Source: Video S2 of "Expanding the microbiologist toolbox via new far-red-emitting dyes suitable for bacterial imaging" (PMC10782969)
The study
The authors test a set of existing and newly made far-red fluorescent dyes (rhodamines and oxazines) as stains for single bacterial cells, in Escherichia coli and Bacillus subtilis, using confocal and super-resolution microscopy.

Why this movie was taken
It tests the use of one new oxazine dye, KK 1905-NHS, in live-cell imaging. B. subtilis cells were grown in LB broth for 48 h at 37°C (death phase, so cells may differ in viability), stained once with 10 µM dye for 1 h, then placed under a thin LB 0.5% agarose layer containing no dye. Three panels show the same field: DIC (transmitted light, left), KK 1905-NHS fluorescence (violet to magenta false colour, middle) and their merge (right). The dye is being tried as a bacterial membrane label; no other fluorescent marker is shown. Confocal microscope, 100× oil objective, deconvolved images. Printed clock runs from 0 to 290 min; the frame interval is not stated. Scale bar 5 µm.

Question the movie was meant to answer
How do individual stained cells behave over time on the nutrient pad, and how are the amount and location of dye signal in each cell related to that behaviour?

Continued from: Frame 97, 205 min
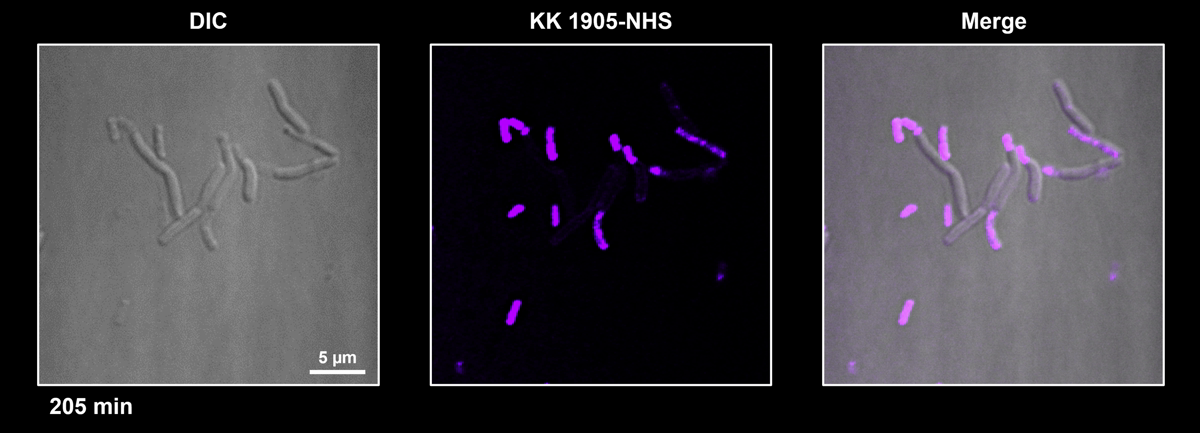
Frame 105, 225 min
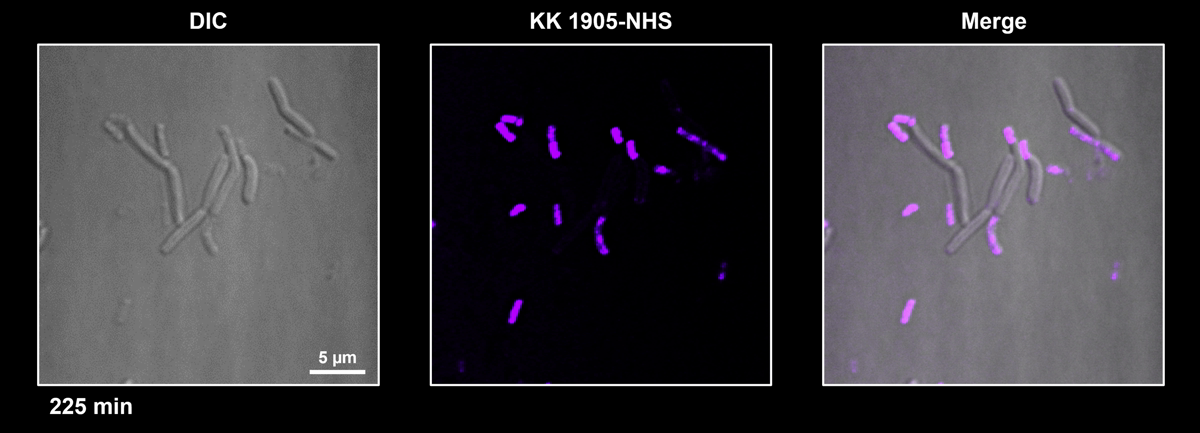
One cell that had been growing has probably lysed. The bent chain's horizontal rod was intact but nearly stalled at 205 min; by 225 min its DIC body and outline are gone, leaving faint debris and a few KK 1905-NHS specks along its former position. Its filled end cell and the spotted cells remain in place, so drifting or defocus is less likely. A rounded remnant persists where the round body had lain near the hinge. Turgor would empty a *B. subtilis* cell quickly once its wall failed; the stressed hinge, unbalanced autolysins or prophage-encoded lysis enzymes are possible causes, the last known to make wall holes through which membrane bulges out [PMC5589764]. Thus weak label and growth do not guarantee survival, while inert filled cells can persist as bodies.

The lone rod and arm cell each extend by about a fifth in 20 min. The arm cell shows a rounded pole partway along, with the upper part continuing offset behind it, so it has probably divided; the lone rod's notch persists, also favouring a septum. Its contacting passengers part at the arch's apex and fold into a V, confirming that they are separate cells. Several non-growing cells look patchier and dimmer, so bleaching, dye loss or focus must contribute alongside dilution.

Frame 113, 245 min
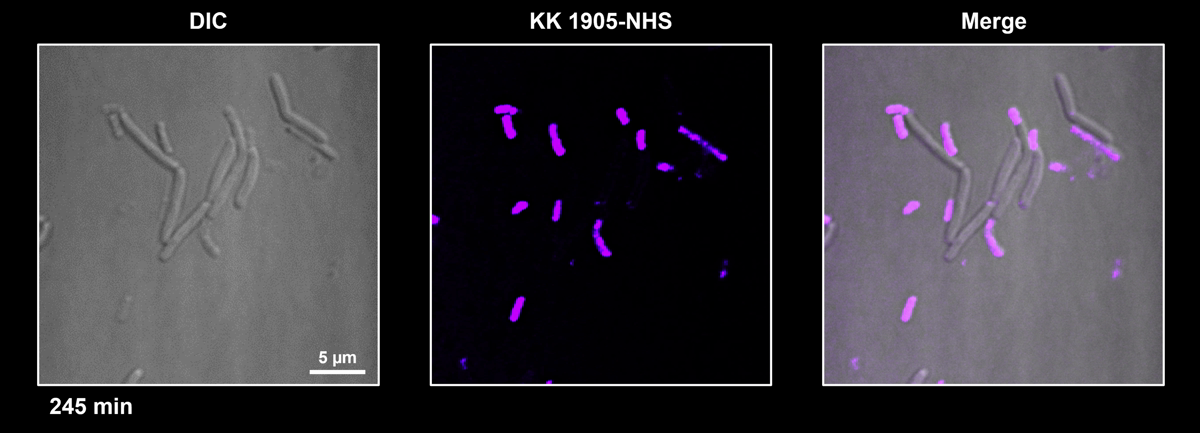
The surviving cells keep growing fast, probably with rebuilt ribosomes and wall synthesis now sustaining it. The lone rod, the rod above the fork and the bent chain's top cell each lengthen by very roughly a quarter in 20 min. The lone rod folds more sharply at its notch into two straight halves, and the top cell sharpens a similar bend, which favours new septa with daughters hinging but still joined.

Growth also rearranges the inert cells. The rod above the fork pushes its filled passenger outward, widening the gap between the former filled pair, and the lone rod's passengers swing from a V to a T. Almost unlabelled rod tips also enter at the field edges.

KK 1905-NHS almost vanishes from growing sidewalls but lingers as specks near some poles, where *B. subtilis* wall is known to turn over slowly. Filled cells regain bright, even label, so their dimming at 225 min was probably focus or image scaling, not bleaching or dye loss. The vanished rod has not returned, supporting lysis.

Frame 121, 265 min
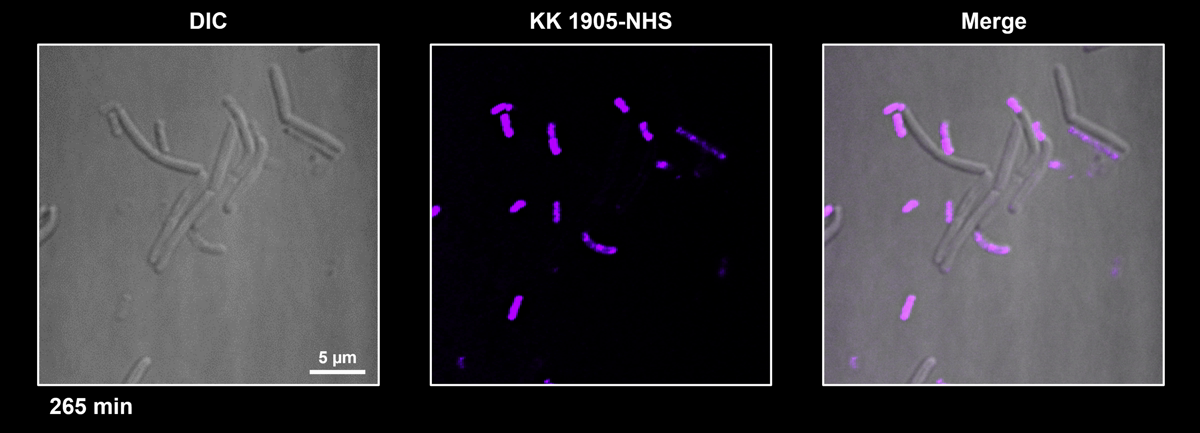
The surviving cells keep up their growth, and the lone rod now looks like two growing daughters hinged at a shared pole. Each half lengthens by roughly a third in 20 min, a doubling time near 50 min and so still modest for LB. The lower half swings round to lie alongside the arm cell. Such tight folding without lysis fits a completed septum whose peripheral wall is only partly cut. The bent chain's top cell also lengthens around its sharp notch, and a rod at the lower field edge grows further in.

Dead weight is moved, not grown: the spotted short arm swings through a wide angle and curves at unchanged length, probably pushed by the rods sliding past it. The short rod's filled passenger acquires a kink, more likely an old septum or weak wall bending than new division.

KK 1905-NHS becomes patchier and dimmer in the spotted cells and some filled ones, but not all. Focus or uneven dye loss could cause this; dilution cannot, since they have not grown.

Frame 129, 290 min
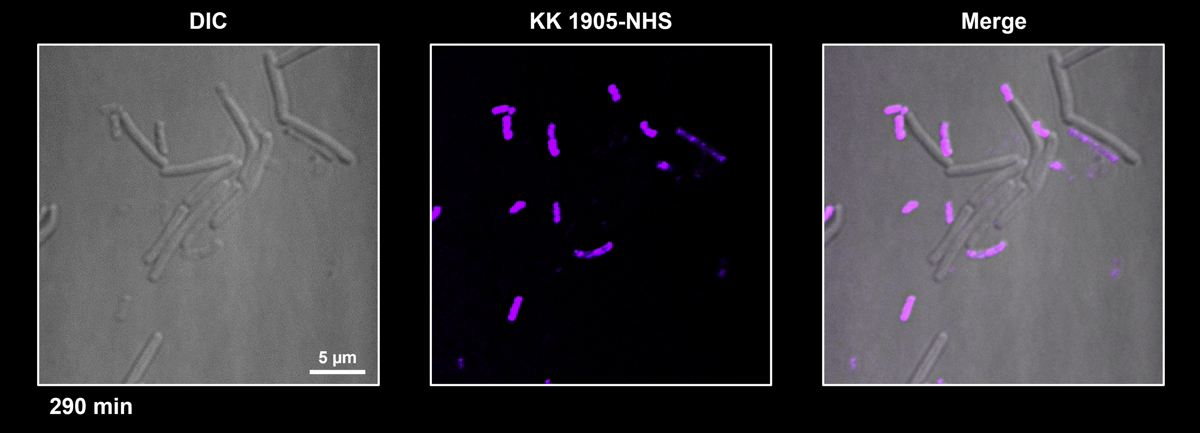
The survivors are still growing fast and now dividing into hinged chains. The lone rod's upper half, gently curved at 265 min, lengthens by about a third in 25 min and snaps at its middle into two straight segments of nearly equal length. Its lower half, lying beside the arm cell, shows a rounded pole partway along, so the original rod now probably spans four cells. Such midpoint folding favours finished septa with the shared wall only partly cut, though buckling is not excluded. The rod above the fork straightens on its passenger's side and now folds sharply where it was curved. The bent chain's top cell lengthens around its notch and meets a second rod entering at the field edge. In the crowded fork, new rod ends suggest further division, but overlap hides lineages.

The inert cells keep their lengths. The lone rod's filled passenger still caps its upper pole, the rod above the fork pushes its own passenger further outward, and the spotted arm swings further and pales in DIC, from defocus or lost contents.

KK 1905-NHS is nearly gone from growers but strong in most non-growers, though the bend's two spotted cells have dimmed. Over the movie, filling marked cells that never visibly grew, whereas outlined cells variously grew, stayed inert or apparently lysed: a thin outline permits growth without guaranteeing it.

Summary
Starved *B. subtilis* rods met fresh LB in different physiological states. Most of the bent chain and several other rods carried KK 1905-NHS as a thin outline, while compact cells, some in the same chains, were filled (0 min). No growth was measurable for about 75 min. Viable cells were probably in lag, rebuilding ribosomes and metabolism. First lengthening appeared at about 90–120 min and was clear by 135–160 min. Growth then accelerated, probably by side-wall insertion, to a doubling time near 50 min, and from about 205 min notches and sharp folds suggested septa with daughters still hinged together; by 290 min one starting rod probably spanned four cells. Growing cells pushed attached inert neighbours aside, bending or breaking their links. Filled cells kept their size and bright label, while growing cells lost nearly all of theirs. Three initially outlined cells became strongly labelled and did not grow: the lower cell of the chain's bend at 30 min, then its upper cell and the short arm at 75 min. The chain's horizontal rod grew, nearly stalled between 180 and 205 min, then apparently lysed by 225 min.

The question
The movie answers this partly. The link with behaviour is consistent: cells filled at 0 min never visibly elongated or divided and were still bright at 290 min, whereas every tracked grower began weakly labelled and outlined. Compare 0 and 120 min for the initial patterns, and 205 and 290 min for growth with label loss. The outline did not guarantee growth, because three outlined cells became bright and inert, and one grower apparently lysed. Dilution by growth explains part of the loss, but not all: outlines already dimmed by roughly a third or more over the first 75 min, before clear growth. In the companion movie, with KK 1905 itself in the pad, many growing rods also look faint beside bright compact bodies, so living cells may simply bind or admit little dye. Filled cells are probably dead or breached, yet no viability marker confirms this, and their near-saturated display could hide some loss. There are few cells and no unstained control, and an outline cannot distinguish membrane from wall at this resolution.

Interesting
Three outlined cells brightened, one at 30 and two at 75 min, without new dye in the pad. They may have lost membrane integrity during recovery, exposing internal sites to residual or released dye; the short arm lost DIC contrast along part of its length as it brightened. I am fairly sure the change is real, because it persisted in single cells while neighbours stayed outlined, but unsure of its cause. Adding SYTOX Green and a membrane-potential dye, with z-stacks, would test it.

A round, dim, dye-bearing body appeared at 30 min outside the hinge between the first of these cells and the horizontal rod, grew brighter until about 160–180 min, and stayed in place as the rod grew past it. The rod vanished next to it between 205 and 225 min. In other work, prophage-encoded lysis enzymes make holes in the *B. subtilis* wall through which membrane protrudes, and released enzyme can damage neighbours [PMC5589764]. That would link the body to the lysis, but an unrelated out-of-focus body, autolysin imbalance or stress at the hinge is also possible. Faster z-stack imaging of prophage-cured and autolysin-deficient strains, and of single cells versus chains, could separate these.

Label fell more than elongation predicts, leaving specks near some poles. KK 1905-NHS may partly bind wall amines and be shed as sidewalls turn over; wild-type *B. subtilis* sheds about half its peptidoglycan per generation [PMC10653849]. This is speculative, since bleaching or loss of membrane-held dye could contribute. Staining protoplasts and isolated walls, and comparing wild type with turnover-defective autolysin mutants under bleaching controls, would test it.

